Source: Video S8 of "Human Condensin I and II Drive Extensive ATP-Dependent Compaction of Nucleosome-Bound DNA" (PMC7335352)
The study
The authors purify the two human condensin complexes, examine their architecture, and use single-molecule DNA curtains to test what they do to naked and nucleosome-bound DNA.

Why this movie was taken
Chromosomal DNA carries nucleosomes, so the authors add condensin II to DNA with a few nucleosomes. No cells are filmed. One λ-DNA molecule (48,502 bp) is tethered by one end to a lipid bilayer at a chromium barrier and stretched by buffer flow in a TIRF microscope, at 37°C with ATP. Its tethered end is towards the top and its free end towards the bottom. Green: DNA stained with YOYO1. Magenta: ATTO647N-labelled histone octamers (recombinant Xenopus, about 3 to 4 nucleosomes per DNA on average). White: overlap of strong signals. Condensin II is unlabelled and not visible. Left of the white line: the molecule itself. Right: its kymograph, position vertical, time left to right, already complete in the first frame. Bars: 2 µm (vertical), 60 s (horizontal). Frames about 5 s apart; printed clock ends at 665 s.

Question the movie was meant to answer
What happens over time to the DNA's length and to the position of the nucleosomes when condensin II is present?

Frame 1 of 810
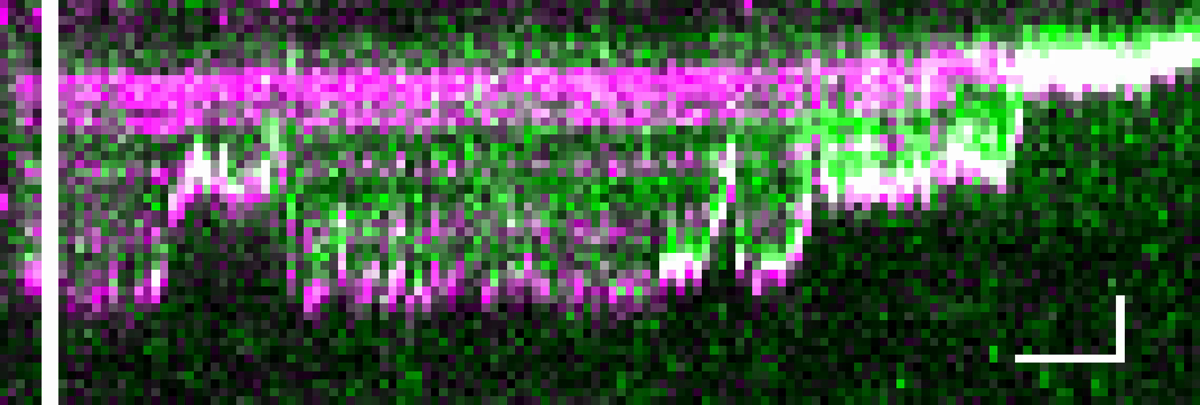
The system is one λ-DNA molecule carrying a few nucleosomes, with condensin II and ATP in the buffer. Each nucleosome wraps about 147 bp around a histone octamer, so three or four shorten the DNA by well under 1 µm and serve mainly as position markers. Condensin II is an SMC complex whose ATPase heads, hinged coiled coils and HEAT-repeat subunits bind DNA. In other single-molecule work, condensins use ATP to reel DNA into loops. Flow drag opposes this: tension is highest at the tether and falls to almost nothing at the free end, where compaction should be easiest to start. The experiment asks whether condensin II can shorten nucleosomal DNA, and whether the histones are carried along, pushed aside or lost.

At this moment the DNA is extended, though not taut: its span of roughly 8 µm is only about half of λ's 16.5 µm contour, so each µm holds about 6 kb on average rather than the 3 kb of straight DNA. Lengths converted at 3 kb/µm are therefore minimum estimates. Histone signal sits near the tether and again close to the free end, roughly 6 µm apart, with faint, diffuse YOYO1 between them. No dense DNA cluster is visible, so any condensin II already bound has not yet compacted it detectably. The distal histones will report how the free end moves.

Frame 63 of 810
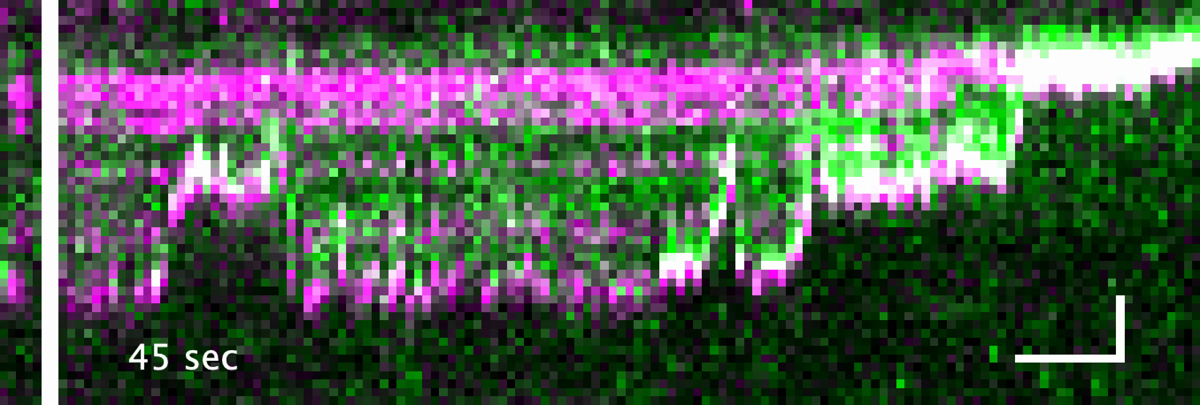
The DNA stays extended for these first 45 s. Condensin II has not produced lasting shortening: the distal histones remain roughly 6 µm beyond the tether-proximal ones, and YOYO1 has not gathered into a persistent cluster.

The loose end is mobile, however. Its histone signal shifts sideways, fades in some frames and then returns at about the same distance from the tether. That return argues against histone loss. More likely, the low-tension end swings thermally, sometimes rising out of the thin TIRF illumination layer or blurring within an exposure. The histones near the tether move much less, as expected where flow tension is highest.

The YOYO1 beside the distal histones at 45 s is within this flicker, so it is not yet evidence of compaction. This quiet period probably reflects waiting for condensin II to bind, or for bound complexes to hold a loop against the flow. Because condensin II is unlabelled, the movie cannot separate these possibilities.

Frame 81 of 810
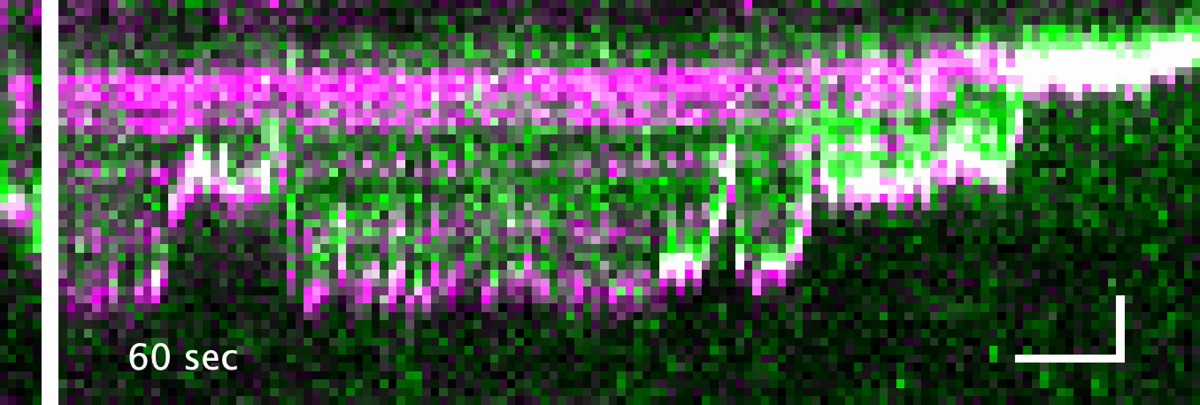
Condensin II has probably begun to compact the loose end of the DNA. Between 55 and 60 s the distal histones move about 1.8 µm toward the tether, leaving their old position empty. They now coincide with a compact YOYO1 cluster about 3.5 µm from the tether-proximal histones, which have stayed put. This shift is far larger than the earlier flicker.

YOYO1 and histones had also coincided briefly at the end at 50 s, but by 55 s the signal was diffuse again and about 0.5 µm closer to the tether, so that may have been an unstable start or only end motion.

The distal nucleosomes are carried with the gathered DNA rather than visibly left behind. Drawing in 1.8 µm within one 5 s step takes at least 5 kb of straight DNA, or nearer 10 kb at this molecule's average extension: roughly 1 to 2 kb/s. That is within reach of one fast loop, since loops in metaphase Xenopus extract start at about 2.4 kb/s (PMC7316503). Bridging of slack DNA by several complexes could look the same, because the loop itself is unresolved.

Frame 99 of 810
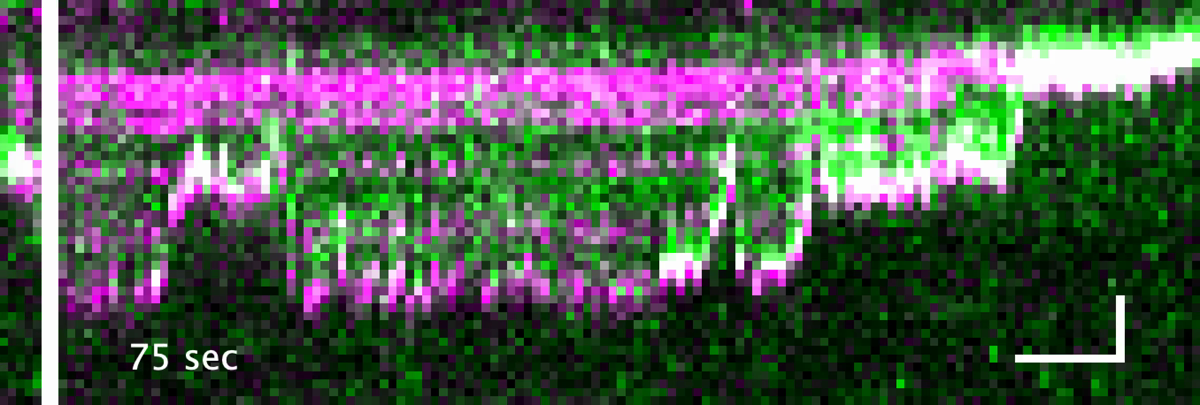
Compaction continues, but more slowly. After the sudden jump, the distal histones barely advance by 65 s, then move about 0.7 and 0.4 µm in the next two 5 s steps, ending roughly 2.5 µm from the tether-proximal histones, which stay in place. The DNA has therefore shortened by a further 1.1 to 1.3 µm while its upstream part remains anchored and extended.

Even if fully stretched DNA were being drawn in, this would amount to more than 3 kb in 15 s. The slower pace may mean that the slackest DNA was taken up first and that further reeling or bridging must work against flow drag.

The cluster's YOYO1 dims at 65 s but recovers while the histones hold their position, so this is not decompaction. By 75 s YOYO1 is strong on the tether side of the distal histones, which lie within and along the cluster's downstream edge. Newly gathered DNA thus probably enters from the tether side, with the nucleosomes travelling along rather than being shed.

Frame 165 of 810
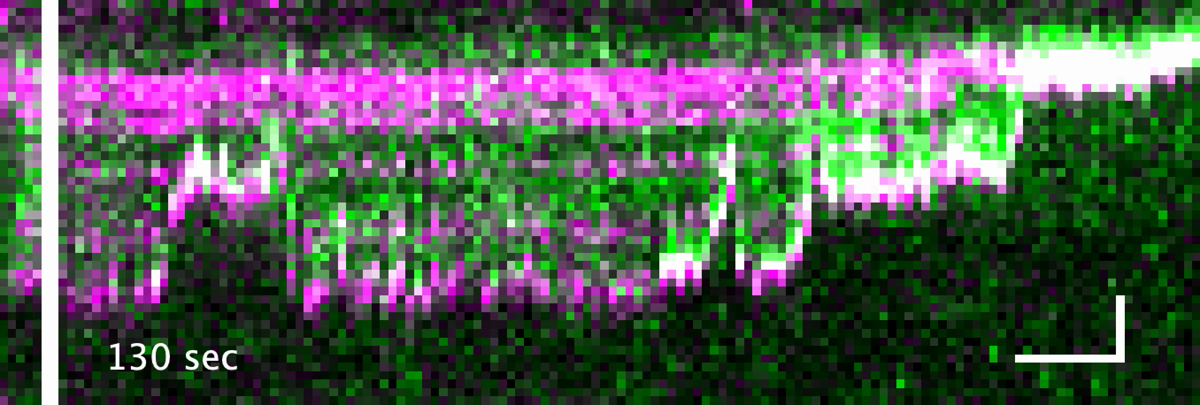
Condensin II holds the DNA shortened for about 50 s, then loses its grip abruptly, and the flow pulls the molecule straight again. From 75 to 115 s the distal histones waver between roughly 2.4 and 3.4 µm beyond the stationary tether-proximal ones. Small outward slips, largest near 100 s, are each recovered, so the hold gives a little and regrips.

At 120 s histone and YOYO1 signal spreads along the flow over about 3 µm, an apparent loosening, but by 125 s the histones are gathered again about 2.5 µm out with YOYO1 on their tether side. The actual release falls between 125 and 130 s: distal histone signal reappears near its starting distance, almost 6 µm from the proximal histones, and the DNA spreads thinly. About 3.3 µm, at least 10 kb, has come free within one 5 s step, 2 kb/s or more.

Such a fast release suggests that one or a few critical attachments failed, by loop slippage, condensin dissociation or broken bridges, and drag did the rest. Fainter histone signals also reappear about 2.2 and 4.4 µm beyond the proximal histones, where others were seen at 45 to 50 s. The nucleosomes therefore probably stayed on the DNA without sliding detectably, within roughly 0.3 µm.

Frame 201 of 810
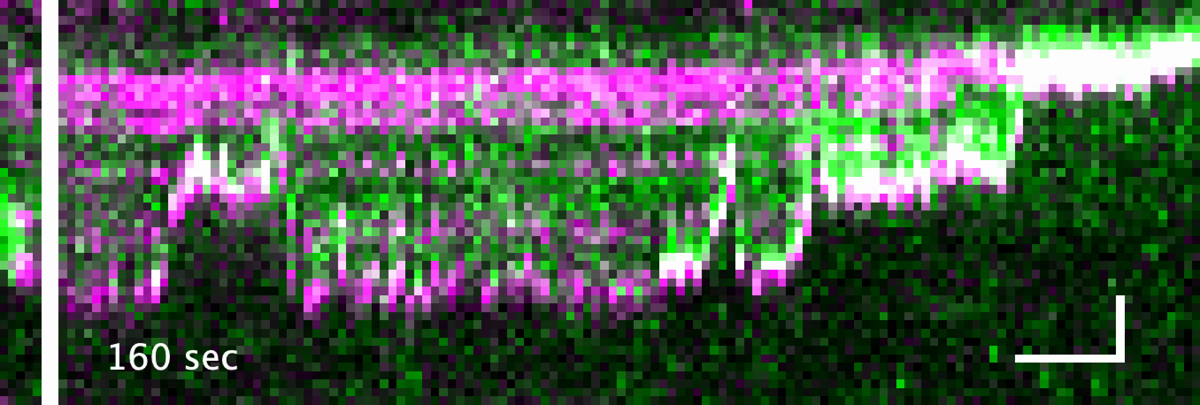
The freed DNA stays extended, and condensin II does not regain a lasting hold in these 30 s. The distal histones fade at 135 s, then reappear near their starting distance, roughly 6 µm beyond the stationary tether-proximal ones, and stay about there through 150 s. Their return after a full cycle of compaction and release strengthens the case that the nucleosomes survived it on the DNA.

At 155 and 160 s the distal histones sit about 0.5 µm closer to the tether, and by 160 s YOYO1 brightens over 1 to 2 µm just upstream of them. The slack end may be gathering again, with DNA on the tether side of the nucleosomes as before. The kymograph shows that such patches come and go here without lasting shortening, so this is at most a brief, failed attempt, perhaps a small loop or bridge that flow undoes. Recoil of the loose end could look the same.

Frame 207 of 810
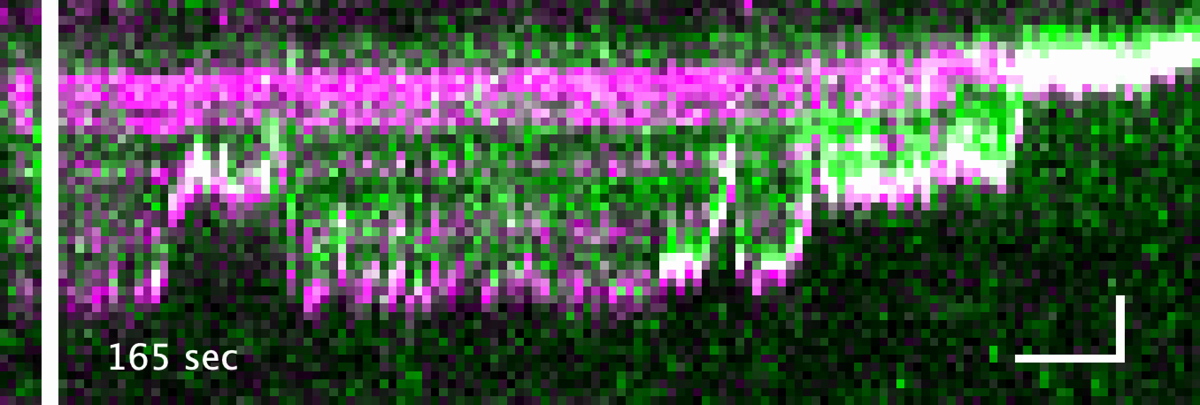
The loose end relaxes within a single 5 s step, so condensin II had not secured the DNA that seemed to be gathering at 160 s. At 165 s the YOYO1 patch upstream of the distal histones has dispersed into faint, scattered signal, as expected for DNA again spread thinly along the flow. The tether-proximal histones remain in place.

The distal histone signal is now weak, with only a trace about as far out as before or slightly farther. This dimming matches earlier fades that were followed by recovery, so the end has more likely swung out of the thin TIRF layer or blurred than lost its nucleosomes.

Such rapid reversal fits either a small loop or bridge too weak to resist drag, or simple recoil of a slack end with no condensin II involved. Unlike the 55–110 s compaction, nothing held the DNA here.

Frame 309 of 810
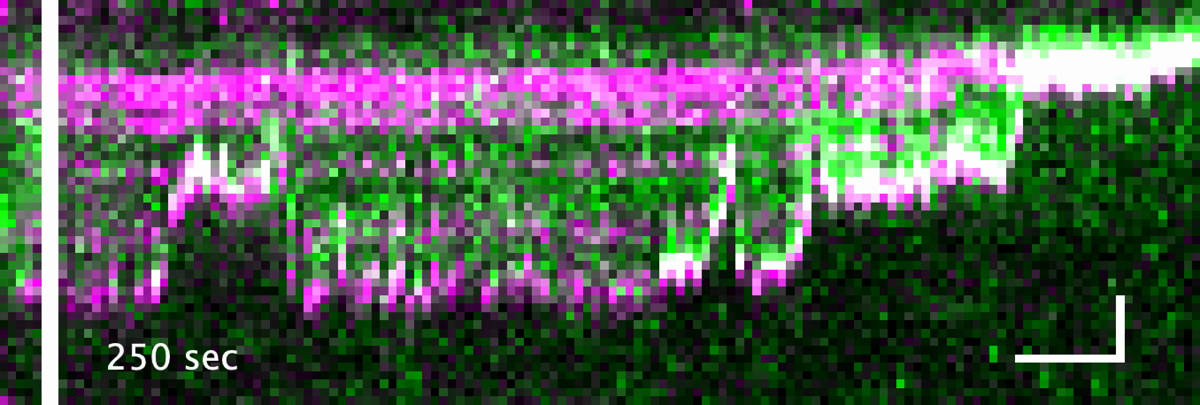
Condensin II still has no lasting hold on the DNA, which stays extended from 165 to 250 s. The distal histones, almost lost from view at 165 s, are clear again by 180 s and keep returning about 6 to 6.5 µm beyond the stationary tether-proximal ones. This supports the view that the earlier fading was end motion, not nucleosome loss.

At 180 and 205 s, and more faintly at 220 s, a second histone signal lies roughly 1.5 µm upstream of the distal one. Because both appear in the same frame, it is probably another nucleosome on the stretched DNA, and its similar position each time gives no sign of sliding.

YOYO1 flickers and is brighter between the histones at 250 s, but it is diffuse and the end has not moved in, so this is not compaction. The long pause since release suggests that the condensin II that held the DNA left or became inactive; weak loops lost to drag are also possible.

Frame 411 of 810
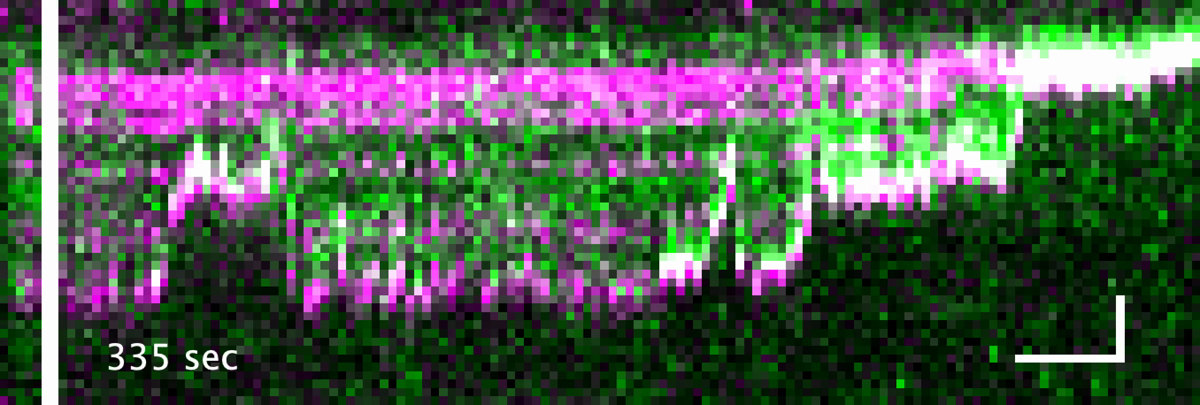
Condensin II still has not shortened the DNA. From 250 to 335 s the distal histones repeatedly dim and return about 6 µm beyond the tether-proximal ones, without a sustained inward shift. YOYO1 is often strongest along the middle of the molecule but stays spread out, so there is no sign of a cluster holding DNA against the flow.

At 320 s a histone signal stands out about 2.4 µm beyond the proximal histones. It cannot be the distal group drawn in, because the distal histones are visible near full extension in the same frame. Histone signal recurs at this place in most frames since the release, and again about 4.4 µm out, where a second signal was seen earlier. The molecule therefore probably carries at least two intermediate nucleosomes, between the proximal and distal groups. Each keeps its place within about 0.25 µm, which gives no sign of sliding.

About 200 s after the release, the nucleosomes remain on extended DNA. Compaction is therefore probably limited by a rare step, such as condensin II binding or forming an attachment that survives drag, which this unlabelled protein leaves unresolved.

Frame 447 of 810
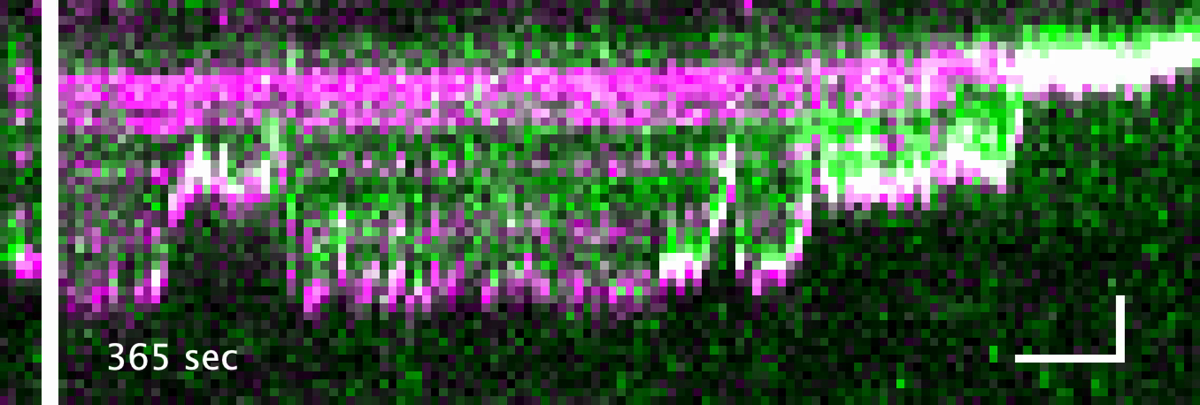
Condensin II has probably regained a hold on the loose end of the DNA. The distal histones are faint at 345 s, then reappear at 350 s in a compact YOYO1 cluster about 0.5 µm closer to the tether than in the extended state. The cluster stays there through 365 s, whereas the similar patch at 160 s dispersed within 5 s. The tether-proximal histones have not moved.

So far, the hold has gathered DNA without reeling much in. The small shortening may understate the amount captured, because DNA near the free end is slack and coiled. Less end swinging would fit a small loop or bridged clump, still unresolved.

YOYO1 extends toward the tether from the distal histones, which lie at the downstream edge as in the first compaction. It weakens at 365 s, but the histones hold position, so this is not clear release. A faint intermediate histone signal about 2 µm beyond the proximal ones suggests that upstream DNA remains extended.

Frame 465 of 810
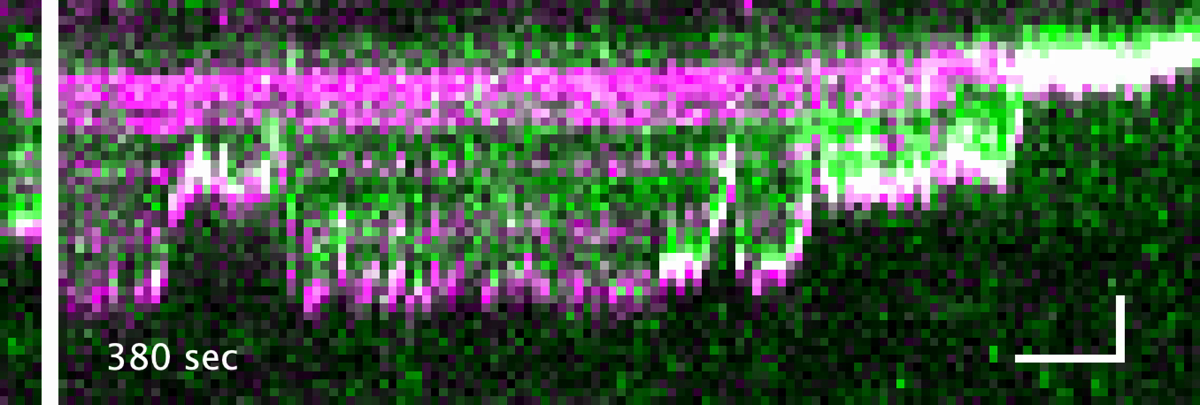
Active shortening begins, though probably not mainly at the held end itself. The distal cluster stays about 5.6 µm beyond the tether-proximal histones through 370 s, then moves about 0.5 µm toward the tether by 375 s and a further 0.8 µm by 380 s, ending roughly 4.4 µm away while the proximal histones stay nearly put.

The intermediate nucleosomes suggest where the DNA goes. By 380 s the outer one has moved in almost as far as the distal histones and still lies about 1.4 µm upstream of them, whereas its distance from the inner one has fallen from roughly 1.6 to 0.7 µm. YOYO1 also brightens between the two, separately from the cluster at the end. Condensin II is therefore probably gathering DNA at a second site, between the intermediate nucleosomes, and towing the compact end inward as a passenger.

Taking up 1.3 µm in 10 s means at least 3.8 kb, or about 0.4 kb/s. Loop growth would explain this; bridging remains possible, and the intermediate signals are faint. The nucleosomes are carried along rather than lost.

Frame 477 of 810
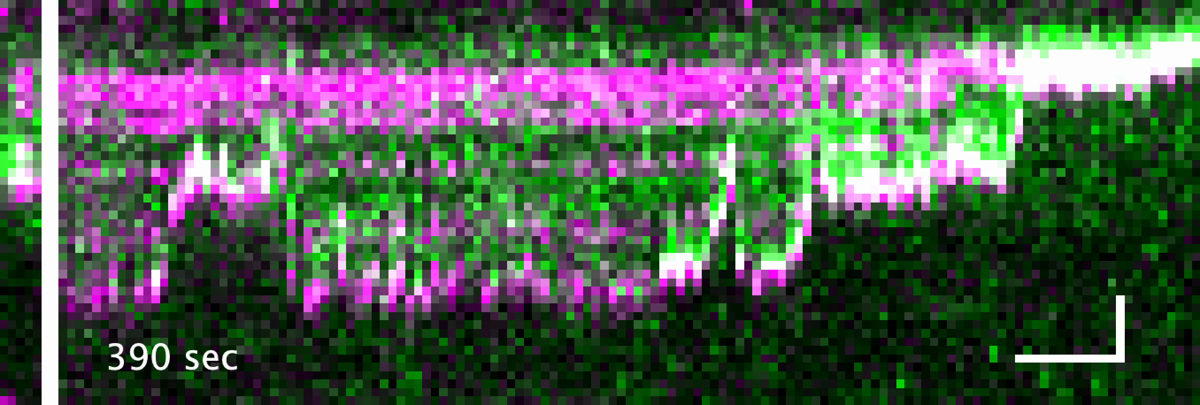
Condensin II keeps shortening the DNA without stalling. The distal histones advance about 0.5 µm by 385 s and a further 0.9 µm by 390 s, ending roughly 3 µm beyond the tether-proximal histones. This averages about 0.14 µm/s, similar to the preceding 10 s; if the DNA taken up was nearly straight, it represents at least 0.4 kb/s. Sustained uptake over 20 s favours an active process such as loop extrusion over passive recoil, although repeated bridging remains possible.

By 385 s the two intermediate nucleosomes have probably been drawn together into one brighter histone signal, about 1.3 µm upstream of the distal histones and amid bright YOYO1. By 390 s this joint signal and the distal one are only about 1 µm apart, within a single stretch of dense DNA. The DNA between the intermediates thus seems to have been taken up first, and the gathered DNA upstream is now meeting the compact end.

The distal histones still mark the downstream edge, so nucleosomes are being gathered with the DNA rather than visibly shed or blocking its uptake.

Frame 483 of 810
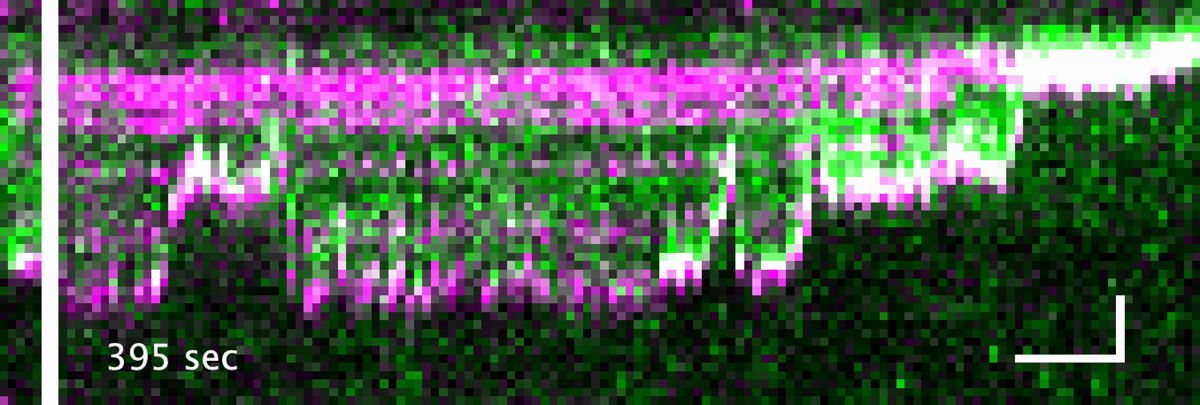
Condensin II abruptly loses most of the DNA it had just gathered, and flow stretches the molecule again. Within one 5 s step the distal histones go from about 3 to roughly 5.4 µm beyond the tether-proximal ones, which stay near the tether, while YOYO1 upstream spreads thinly along the flow. At least 7 kb has come free, over 1.4 kb/s and several times faster than uptake, so drag probably pulled DNA through a failed grip.

The release is incomplete and apparently local. The two intermediate nucleosomes separate again to about 1.7 µm, close to their spacing on extended DNA, so the DNA gathered between them has run out. A small YOYO1 cluster still overlaps the distal histones, which sit about where they did during the hold at 350 to 370 s, and slightly nearer the outer intermediate nucleosome than on fully extended DNA. The upstream attachment has therefore probably failed while another at the end survived, although rapid rebinding there is possible.

The intermediate and distal nucleosomes have come through a second release close to their old places on the DNA.

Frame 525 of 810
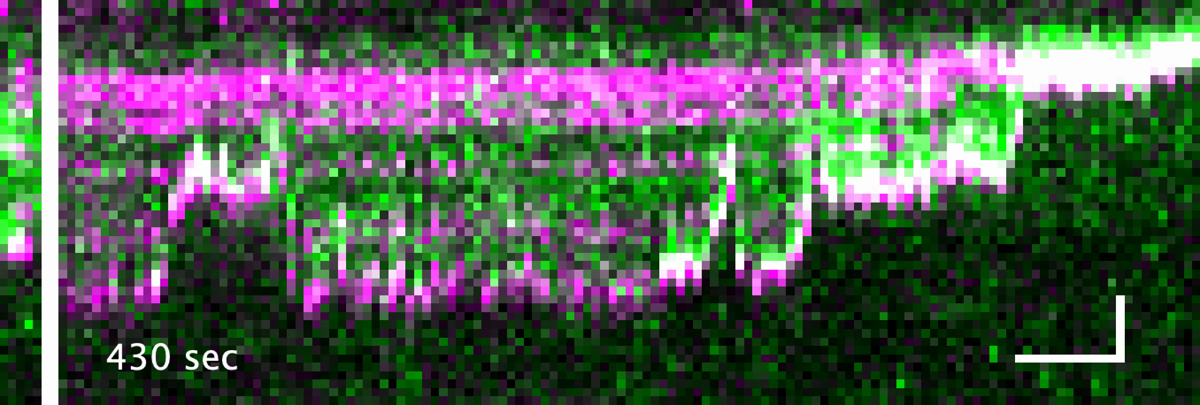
Condensin II keeps an imperfect hold on the loose end, then starts shortening the DNA again. The distal cluster holds at 400 s, but at 405 s the histones slip outward by about 0.7 µm, back to near full extension, and the YOYO1 beside them weakens. The surviving attachment inferred at 395 s was therefore less secure than it looked; it may have slipped or been replaced.

By 410 s a small YOYO1 cluster again overlaps the distal histones, which stay roughly 5.6 µm beyond the tether-proximal ones through 420 s. They then move in by about 0.45 µm at 425 s and a further 0.25 µm at 430 s. Two inward steps in a row make simple end recoil less likely. The outer intermediate nucleosome comes a little closer to the distal histones, as expected if DNA is now being taken up at the end itself.

At 430 s the inner intermediate nucleosome, about 2.1 µm beyond the proximal histones, coincides with a new bright patch of YOYO1. DNA is probably also gathering there, so condensin II may be acting at two places at once. That nucleosome has neither been lost nor moved far.

